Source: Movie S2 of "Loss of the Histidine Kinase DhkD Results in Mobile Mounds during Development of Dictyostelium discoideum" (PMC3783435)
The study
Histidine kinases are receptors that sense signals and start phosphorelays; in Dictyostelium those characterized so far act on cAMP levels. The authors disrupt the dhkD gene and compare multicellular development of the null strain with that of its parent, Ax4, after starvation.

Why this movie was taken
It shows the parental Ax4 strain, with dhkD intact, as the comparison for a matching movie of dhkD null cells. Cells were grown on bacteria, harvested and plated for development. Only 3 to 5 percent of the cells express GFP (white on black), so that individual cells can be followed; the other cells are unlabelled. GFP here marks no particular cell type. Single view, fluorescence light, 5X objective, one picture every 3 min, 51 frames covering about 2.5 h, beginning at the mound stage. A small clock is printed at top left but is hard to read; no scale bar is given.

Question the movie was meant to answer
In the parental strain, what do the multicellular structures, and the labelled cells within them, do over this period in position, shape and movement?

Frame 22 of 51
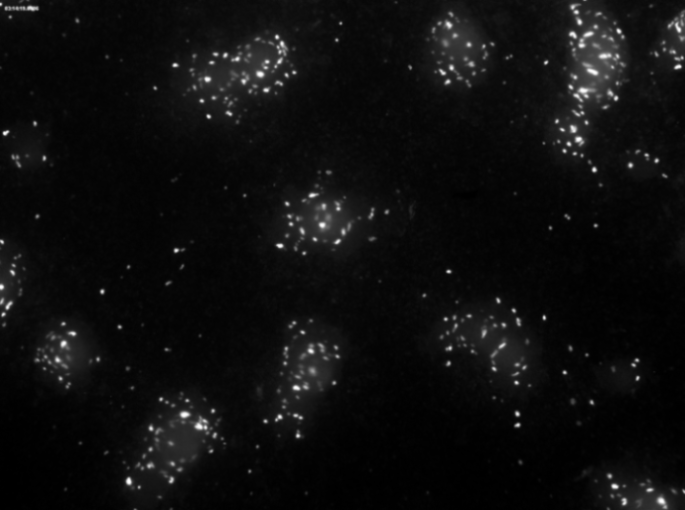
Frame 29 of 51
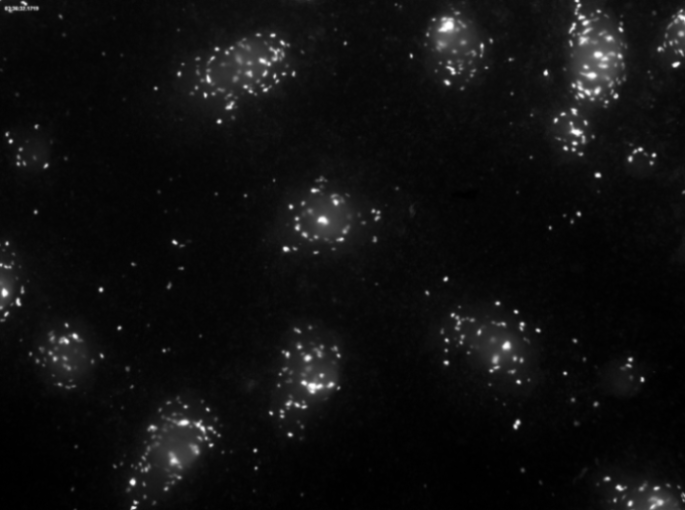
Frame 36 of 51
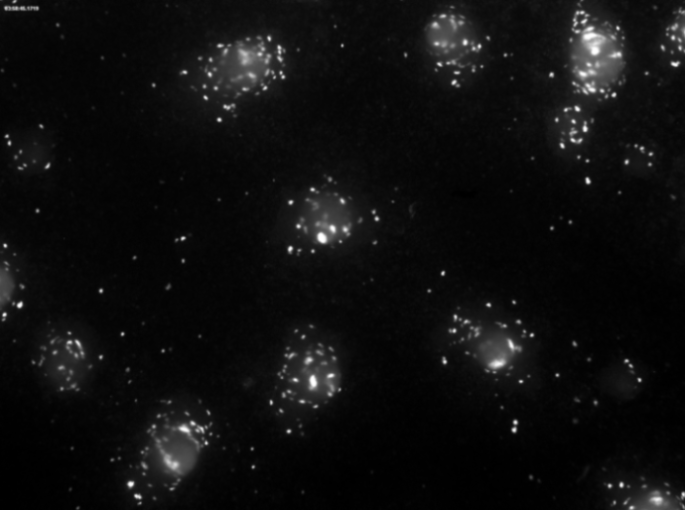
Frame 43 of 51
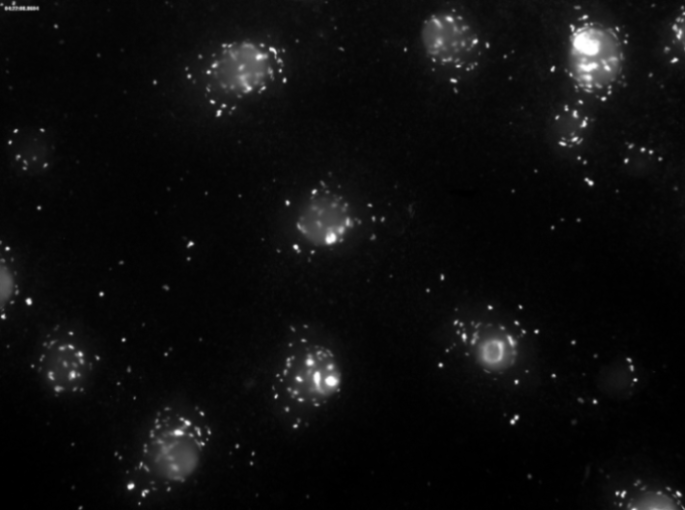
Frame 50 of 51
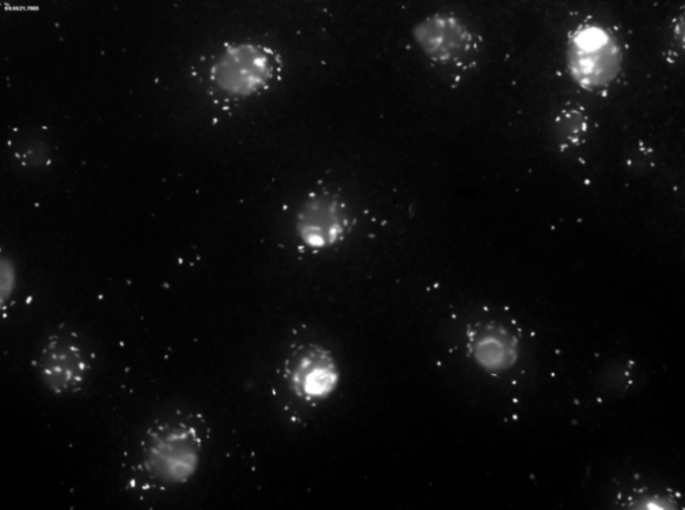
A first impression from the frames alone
A labelled clump from the absorbed lobe seems to settle where the late bright tip patch forms. Seen: a bright clump in the neck enters the base of the larger lobe by about frames 21-25. From about frame 29 a bright body sits just inside that point. It keeps nearly the same place relative to the mound through frames 41-46, and the broad bright patch forms around it at frames 46-48. The notes treat the neck movement and the late patch as separate events. Inference: the last cells drawn in from the absorbed lobe may lodge at, or help seed, the future tip site, so the route of entry could bias tip position. Identity is uncertain around frames 26-31, when several bright spots lie close together.

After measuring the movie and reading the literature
Merging clump not shown to seed the tip
A bright group of labelled slime-mould cells enters a larger mound as two lobes merge and may become a bright spot beside the later tip patch, but this is one mound, the cells mix on entry so their identity is undecided, and nothing here shows that the entry route sets the tip.

The tests that would settle this finding cannot be run on this movie: marked neck cells, imaging faster than one frame per 3 min, depth information, and many mergers. What follows is one aggregate.

As the lower central double aggregate of Ax4 cells rounds up, its small lobe is drawn into the large one. A bright clump, probably several labelled cells, runs along the neck and enters the base of the large lobe by frames 21-25. From frame 29 a bright body sits near the same place until frame 46, and a broad patch then spreads between that body and a second bright spot. These parts are seen.

Whether the body is the clump is undecided. Flux is similar before and after, and with a 6-px search two of two backward rules return to the clump. With 4 or 5 px none completes, and forward following by brightness reaches the body from 3 of 41 spots, two of them in the large lobe. Across 144 linker settings the clump reached the body in 24, another spot in 48 and was lost in 72, while a control was followed in 144. The images show why: streaks from the large lobe join the clump on entry and spots then separate. Partial contribution is about as likely as not.

What the patch is also remains untested. In this mound it gains light from 83k to 184k while the rest stays at 148k to 150k, isolated cells do not brighten, and it ends as a C-shaped ring. One neighbour shows a spot turning into a ring. A rising, curved tip that lenses or defocuses cells could do this. But only 3 of 8 mounds show such a clean gain, and in 3 of 8 the rest loses about as much or more, as real redistribution would. Tip sorting, as the authors presume, may act alone or together with optics.

Entry side is not shown to set tip side. In the other clear merger the patch forms away from the absorbed lobe, and a crude angle is over 90 degrees in 5 of 6 mounds. Against me, the top-right mound appears to take in cells from above and to form its patch there. The mutant movie is too densely labelled and makes no patch.

The paper already reports the late concentration of fluorescent cells as presumed prestalk tip cells, and Figure 3A shows it. Published work describes centripetal sorting to the tip. What is left is an uncertain track of one clump, of low interest.

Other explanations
1. The clump is the later body (0.55): see counts above; even if true it does not show tip seeding.
2. The patch is real accumulation of presumed prestalk cells at the tip, as the authors say (about 0.35 as main source here; may act together with optics): right place and time, absent in the mutant, and 3 of 8 mounds fit redistribution. Against: GFP marks no cell type and in this mound the rest loses no light. The remaining 0.15 is deep labelled cells coming into view.
3. Entry route biases tip position (about 0.04): one coincidence in 1 mound. Against: top-left merger, patch on the far side; crude angle between retreat side and patch over 90 degrees in 5 of 6 mounds, 112 degrees here (two offsets tiny, ring-mound angle unreliable, so weak). In favour, and against my reading: in the top-right mound cells crowd in from above at f26-36 and the patch forms near that upper side (judged by eye, not tracked), although the lower lobe there stays separate.
4. Chance: 3-5 labelled spots lie within 16 px of the patch centre in the four frames counted.

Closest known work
PMC3783435 (opened): same movie; reports the late patch as presumed prestalk tip cells; does not follow the neck clump.
PMC9623536 (opened, passages), nearest outside paper: cells reach the central tip region by centripetal movement against rotation, sorted by ATP level; no lobe merger or entry route.
PMC6478855 (opened, passages): prestalk cells sort chemotactically to the mound top.
PMC12088058 (opened for lens terms, no match). PMC12711200 and PMC10985001 seen in search only.
Left as new: only an unproven track of one clump in one mound. No paper on entry route and tip site was found in six searches of open titles and abstracts.

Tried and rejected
A check failed on import and a check printed nothing; both redone. The single-setting linker traced the body to a larger-lobe cell at (293,367); replaced by 144 settings with a control, then by brightest- and nearest-peak following. Ring photometry in a check used wrong coordinates; redone in a check. My first version called the patch mainly an optical artefact (0.7); the 8-mound comparison gave a clean gain in only 3 of 8, so I lowered it to 0.5, for this mound only, and dropped the artefact label. Lamp change rejected by isolated-cell flux. Saturation: 63 px at f46, 196 at f50, so late flux is a lower bound. Box edges cut the top-right and far-left mounds' surroundings, so their totals are approximate.

